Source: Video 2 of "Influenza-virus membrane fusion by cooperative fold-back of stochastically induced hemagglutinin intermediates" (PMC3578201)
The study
The authors film single influenza virions on a glass-supported planar lipid bilayer in a flow cell and change the pH, to study how the viral hemagglutinin (HA) drives fusion of the viral membrane with a target membrane.

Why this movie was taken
It tests how virions respond when a low-pH step is reversed. Virions carry unmutated X31 HA, with the other genes from the Udorn strain, and bind sialic-acid receptors (GD1a) in the bilayer. They are labelled with the lipophilic dye R18 at a quenching concentration; it brightens when diluted into the target membrane (lipid mixing). Fluorescein on the bilayer is the pH indicator; its background signal falls when pH drops. Both are recorded together in one greyscale panel. pH goes from 7.4 to 5.65, then back to 7.4. Buffer flow is constant except for a stop from about 45 to 95 s to exchange the source buffer. 201 frames; playback about 20 times real speed; exact frame interval not stated (0.5 to 2 s across the study). Illuminated area about 160 µm across; no scale bar or clock; 23°C.

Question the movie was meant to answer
How do the position, movement and brightness of individual virions under flow change, if at all, as pH is lowered and then returned to neutral?

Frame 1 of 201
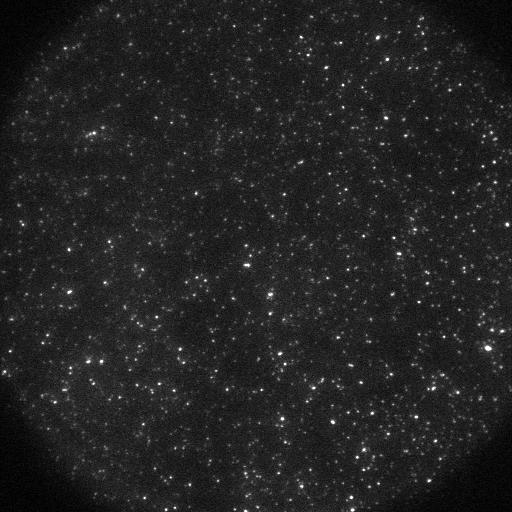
Each bright point is probably a single influenza virion, or a small cluster, held on the bilayer by its hemagglutinin (HA). The HA1 heads grip sialic acid on GD1a; each bond is weak, but a virion makes many at once, and because bonds break and re-form and the gangliosides are themselves mobile in a fluid bilayer, an attached virion can still roll or drift under flow.

At neutral pH the heads also clamp HA2 in its metastable prefusion fold. From other work, acid loosens the heads so that HA2 can extend and drive its fusion peptide into the target membrane. Several neighbouring HAs must then fold back together to merge the outer leaflets, which would release R18 from quenching. Lowering and then restoring pH asks whether HA's response, and any change in how the virion is held, can be undone.

For now the virions appear bound and unfused: hundreds are scattered as compact points, without the spreading halos that dye escaping into the bilayer would make. Their uneven brightness probably reflects differing size, dye load or clustering. The faint haze between them fits fluorescein still bright at pH 7.4, though it needs later frames for comparison. One frame cannot show whether the virions are moving.

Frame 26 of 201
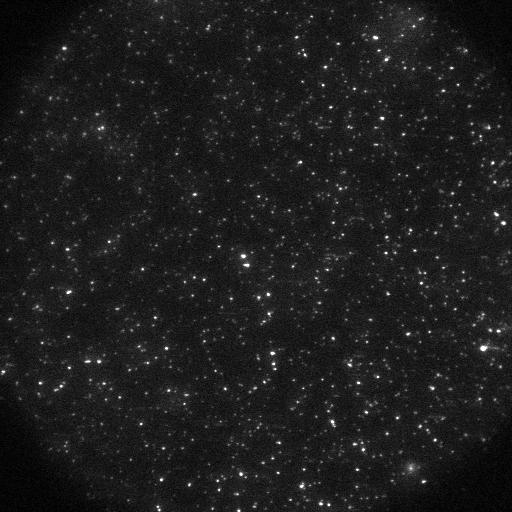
Acid has reached the bilayer; the virions broke loose, rolled downstream, and are now stopping one by one. Streaks, all along one axis, appear by frame 5 and are commonest at frames 8 to 18, as drag carries receptor-bound virions along. Only about a third of the points at frame 4 are still in place at frame 8. Motion starts shortly before the fluorescein haze falls (frames 6 to 9), so a change in drag may have begun it; acid loosening HA1's hold on sialic acid probably adds to it.

Arrest follows within the same acid pulse. Between frames 20 and 24 about three quarters of the points hold their place, and one bright virion in the lower right slides about 11 µm, then stops near frame 23. The quieting is not loss of particles, because countable points recover from about 970 to 1,300, and the remaining streaks show flow is still on. Inserted HA2 fusion peptides are probably the new anchors, though nothing here labels them.

A few sites have gone further: a halo appears by frame 16, then widens and fades, and another forms by frame 25. That fits R18 entering the bilayer after HAs fold back together and merge the outer leaflets. Most virions show no such release yet.

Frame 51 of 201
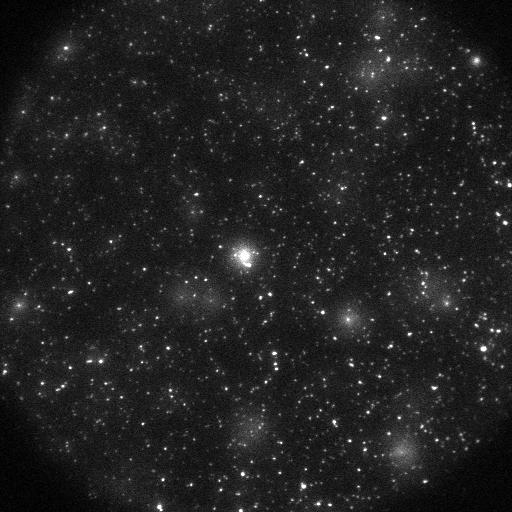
Virions are now merging their outer leaflets with the bilayer one at a time, so the acid signal is still acting. From about frame 32, new sites keep lighting up: a point brightens as R18 escapes quenching, then a round halo spreads several microns and dims over roughly ten frames as the dye diffuses through the bilayer. The bright central particle swells and releases dye by frame 51, while its neighbour stays compact. This staggering fits chance timing, with each virion waiting for enough adjacent HAs to extend, insert and fold back. Most have not released visible dye, and lipid mixing does not show that a pore has opened.

Arrest came before most of this hemifusion. Between frames 28 and 32, with streaks still showing flow, about four fifths of the points already hold their place. The last rollers then all stop together at frame 34, which marks the flow stop rather than anchoring, so only these few remain untested. The nearly uniform half-micron shift of bright virions after that, against the earlier flow direction, looks like chamber drift rather than rolling.

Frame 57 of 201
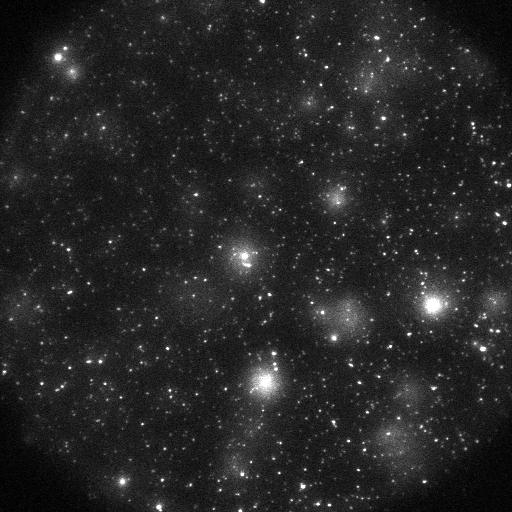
The acid-triggered virions are now merging outer leaflets more often: about 17 new R18 releases in these six frames, against about 22 in the previous eighteen. The haze between them stays dark, so pH is apparently still low. A faster pace after a delay fits several HAs having to extend and cooperate before a virion hemifuses.

The brightest new site, below the central particle, goes from an inconspicuous point to intense by frame 53, then spreads several microns as a round halo by frame 57. Brightening this large fits relief of quenching; the most intense sites probably hold more dye or are clusters. One older halo rebrightens at frame 53, perhaps a second virion or a second burst of release.

Sites beside active ones often stay compact, suggesting each virion fires independently. Virions barely move and show no streaks, as expected while flow is stopped, so this interval adds nothing about how strongly they are anchored.

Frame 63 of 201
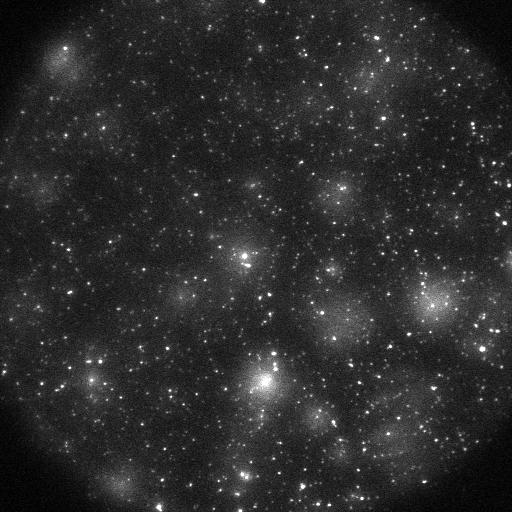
Neutral buffer is just arriving while acid-activated HAs are still merging outer leaflets. At frames 62 to 63 the fluorescein haze starts to rise at once across the whole bilayer, including dye-free areas far from any release, so this is pH recovering rather than R18 spreading. Flow restarts with it: a few bright virions that had sat still since frame 34, including one right of centre, begin sliding again along the old flow axis.

Hemifusion is still brisk, about two new R18 releases per frame. The clearest site, below and right of the brightest halo, goes from inconspicuous to intense by frame 59, then spreads and dims over the next four frames. The contrast between one-frame brightening and slower decay suggests that dequenching begins abruptly once HAs fold back, while diffusion through the bilayer sets the fading. The brightest site flares again at frames 61 to 62 inside its old halo, which favours a second virion in a cluster, though renewed release from the first is possible.

Most virions, including unfused neighbours, stay compact and in place as the drag returns, so the anchoring laid down in acid is now being tested again.

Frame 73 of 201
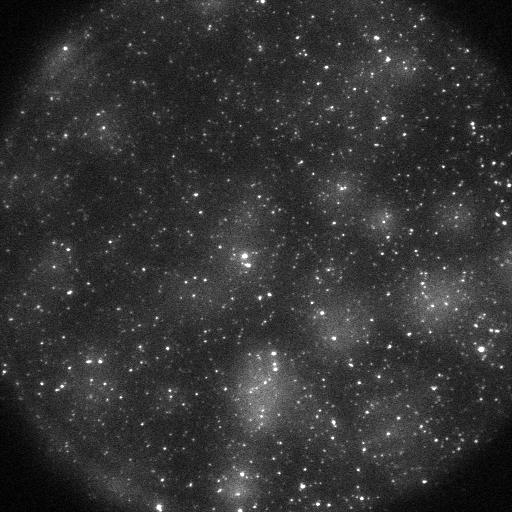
PH is back to neutral and hemifusion is shutting down. The fluorescein haze finishes its jump by frame 65 and then levels off everywhere. About nine more virions release R18, but all begin by frame 68 and no clear new release follows to frame 73. By frame 65 at least three sites ignite, including one inside the older halo right of centre; another peaks above it at frame 68. These late ones probably carried HAs that had already extended in acid, while neutralisation stops fresh HAs from being triggered; exhaustion of the readiest virions could add to the fall.

The brightest site loses its intense core by frame 65, while virions at its lower end release dye, and overlap of these sources probably elongates the halo. The flare within the right-hand halo leaves a compact point, suggesting incomplete dye release or an unfused neighbour.

Flow is on, because a minority move, all in the earlier downstream direction: one in the lower right slides about 5 µm and stops, and one right of centre rolls about 3 µm. The great majority hold position under the same drag, so their arrest has survived the return to neutral pH.

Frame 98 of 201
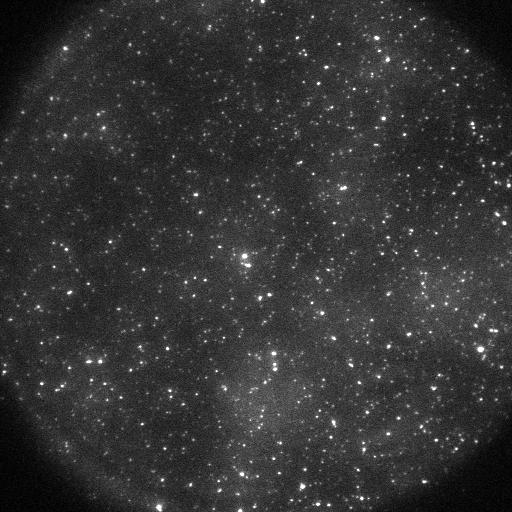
At neutral pH hemifusion has almost ceased, and the R18 already released is mostly mixing through the bilayer. Only two small releases stand out: a faint one toward the right at frame 74, and a glow around frames 79 to 82, above and right of the paired particles in the upper right. Older patches widen, merge with neighbours and fade, as expected for lipid diffusing after its source is spent. The haze stays at its recovered level throughout, so these few virions fused in neutral buffer, probably with HAs extended earlier in acid.

Flow now tests how virions are held. Almost all bright virions stay within half a micron. A few move, and all go downstream: one right of centre rolls about 7 µm, and another that came in from the right edge does much the same. The rollers probably still depend on HA1 bonds to sialic acid that break and re-form. The fixed majority are held more firmly, probably by fusion peptides inserted during the acid step, though firmer HA1 gripping at neutral pH is not excluded.

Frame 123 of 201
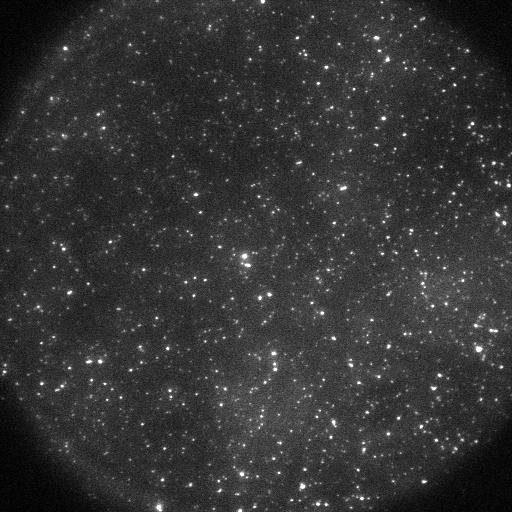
Hemifusion is now rare at neutral pH, with one small release in these 25 frames. A virion inside the old right-hand dye patch brightens at frames 99 to 100, a halo spreads a few microns, and by about frame 103 it is a compact point again, so it kept much of its dye. Released R18 elsewhere keeps diffusing, and the broad patches below the centre and toward the right flatten into their surroundings.

Most virions hold position under flow, but not all. A virion rolling in from the right edge covers about 10 µm. One bright particle in the lower right lengthens from about frame 108 and by frame 123 is two points, one fixed and one about 1.5 µm downstream; it was probably a cluster or pair whose weaker member is peeling away. The large particle near the right edge creeps about half a micron. A long faint streak at frame 111 is a particle carried past.

Drag is therefore real, and the stationary majority are firmly anchored, probably by inserted fusion peptides or hemifusion connections, possibly helped by HA1 regripping receptors.

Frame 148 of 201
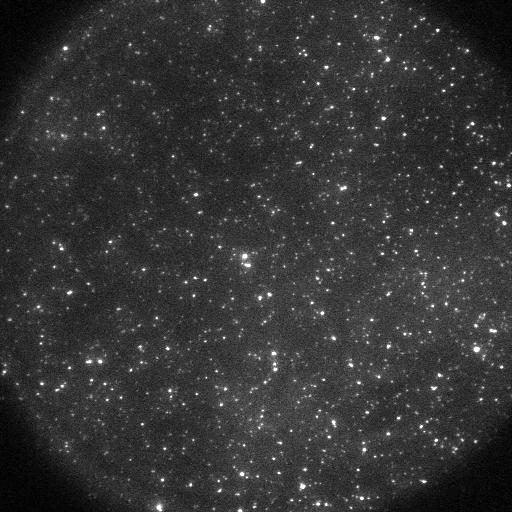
Even long after neutralisation one more virion merges its outer leaflet with the bilayer, near the upper-left edge. A bright point with a halo appears at frame 135; by frame 140 its intense core has gone and R18 has spread several microns, then thins to faint haze by frame 148. Fluorescein has stayed at its recovered level for some 70 frames, so this straggler fused in neutral buffer. HA2 that has extended does not readily refold to its prefusion form (other work models extension as irreversible [PMC4755761]), so enough HAs in this virion may already have been inserted and have folded back together only now. One event cannot rule out another cause.

Nearly all the bright virions hold their places. The few movers go downstream: a bright one right of centre rolls about 7 µm, one on the left slides nearly 4 µm and then stops around frame 143, and the large particle near the right edge creeps about 0.7 µm. Stopping without dye release suggests that rollers can still gain firmer holds at neutral pH. For the fixed majority this fits lasting attachment, probably through inserted fusion peptides or hemifusion connections, though regripping by HA1 is not excluded.

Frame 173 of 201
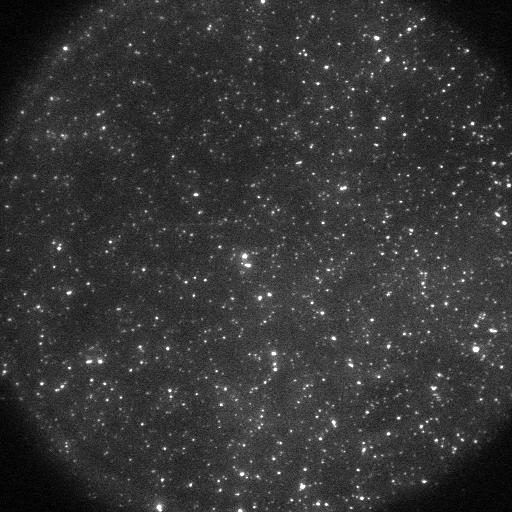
Hemifusion has all but stopped: no virion in these 25 frames shows the brightening and widening halo of R18 release. Dye released earlier is still dispersing, and the patches toward the right and below the centre continue to flatten. The haze stays at its neutral level, so the pause fits neutralisation halting further HA activation, although exhaustion of the readiest virions would look the same.

The remaining virions, most of them apparently unfused, are still firmly held. The central cluster and most other bright particles keep their places, and the large one near the right edge shifts only about 0.2 µm. Loose ones roll rather than vanish: a bright virion near the upper-right edge sits still to frame 157, then moves about 9 µm downstream in short steps, as weak HA1 bonds breaking and re-forming would allow. In contrast, the bright virion that had been rolling right of centre stops at about frame 158 and stays, without releasing dye. Flow is therefore on, and the contrast with the stable majority supports lasting attachment, probably through inserted fusion peptides, with HA1 regripping still possible.

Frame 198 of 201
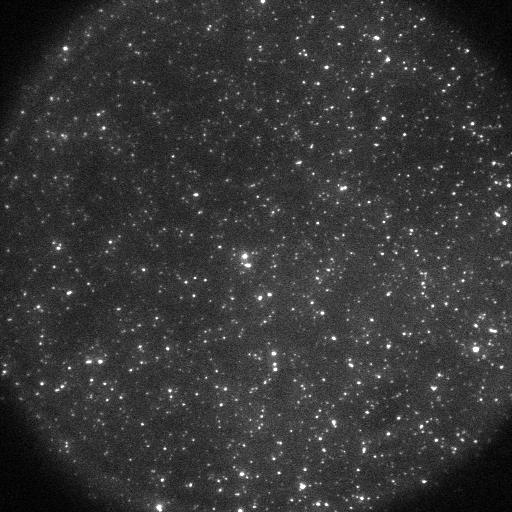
Little changes over this interval: most of the remaining virions stay bound, and none shows the brightening and spreading halo of a new R18 release. The central cluster, the pairs below it and the large particle near the right edge all keep their places, so whatever holds them has lasted to almost the end of the movie.

A minority still rolls. The bright virion that left the upper-right edge travels some 20 µm downstream along the top of the field, passing fixed neighbours. Another, to the right of centre, keeps rolling and then stops at about frame 193. So the same flow moves some virions freely while leaving the rest in place.

The fluorescein haze has remained at its recovered level, so pH is neutral and HA's response has not visibly reversed: most virions do not resume moving. Inserted fusion peptides would explain this, since HA2 that has extended does not readily refold, according to other work [PMC4755761]; renewed HA1 gripping could still contribute.

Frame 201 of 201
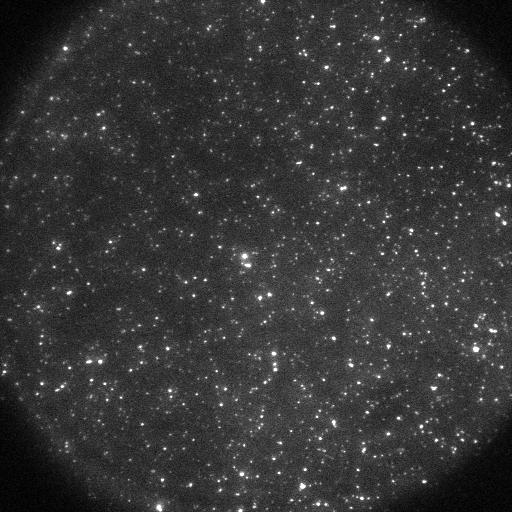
The virions end the movie held in place at neutral pH, with hemifusion silent: none releases R18 over these last frames, and the central cluster, the pairs below it and the large particle near the right edge stay put.

A few weakly held particles still move. The rolling virion at the top advances another few microns downstream, and a short streak near the upper-right edge marks a particle carried by, so flow is on to the end.

Overall, acid brought motion, then arrest while flow continued, then staggered hemifusion of a minority. Restoring neutral pH nearly stopped new hemifusion but did not release the arrested virions, most of which remain compact, without visible lipid mixing. Arrest therefore looks irreversible, probably because HA2 fusion peptides stay inserted in the bilayer. HA1 regripping receptors after neutralisation could also hold virions, and this movie alone does not separate the two.

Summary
HA grips receptors through HA1 and, in acid, extends HA2 into the target membrane. Several neighbouring HAs must then fold back together to merge outer leaflets (about three for X31-type HA in later modelling [PMC4755761]). At frame 1 virions were bound and unfused. Motion under flow began at frames 4 to 5, just before fluorescein fell at frames 6 to 9, and peaked at frames 8 to 18. Virions then stopped one by one while flow continued, so that by frames 28 to 32 about four fifths held their place. The last rollers stopped together at frame 34, the flow stop. Hemifusion began by frame 16, rose to two or three releases per frame at frames 52 to 63, and left broad patches of diffusing R18. At frames 62 to 64 fluorescein jumped everywhere as flow restarted; 28 frames for a stop of about 50 s gives roughly 1.8 s per frame. Releases then ended within a few frames, apart from rare stragglers.

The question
Largely answered. As pH fell, virions rolled, then arrested, and a minority then brightened and released dye. After neutralisation under resumed flow, about nine in ten tracked bright virions stayed within half a micron to the end, compact and dim, while a few rolled downstream. So arrest is not undone by neutral pH, whereas new hemifusion nearly stops. HA1 regripping could also hold virions here. Companion recordings argue against it as the main cause: never-acidified virions under neutral flow keep only about half their positions over 110 frames, and in this lane a second acid step frees few virions (82% in place after four frames, against about a third at the first acid step) yet restarts hemifusion. That favours fusion peptides that stay inserted, and shows that the pause was not exhaustion. Frame intervals may differ between recordings, the neutral baseline here is only a few frames, and the start of motion is not cleanly separated from a change in drag.

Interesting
1. After neutralisation a few virions rolled tens of microns in steps, then some stopped for good, at about frames 143, 158 and 193, without releasing dye. They may have lacked inserted HA2, rolled on HA1 bonds, and met denser receptors or a late insertion. Moderately sure of the motion, unsure of the cause. Sialidase after neutralisation would test this.

2. Small numbers of virions hemifused at neutral pH, near frames 74, 79 to 82, 100 and 135. HAs already extended may finish folding back without acid. Moderate confidence, with few events. Acid pulses of varied length, with a separate pH sensor, would count such events.

3. The central particle released dye by frame 51 yet keeps a bright core to frame 201, while other sites lost theirs. It could be a cluster with unfused members, or a hemifused virion retaining inner-leaflet dye. Unsure which. A content dye, or electron microscopy of the same particles, would distinguish them.

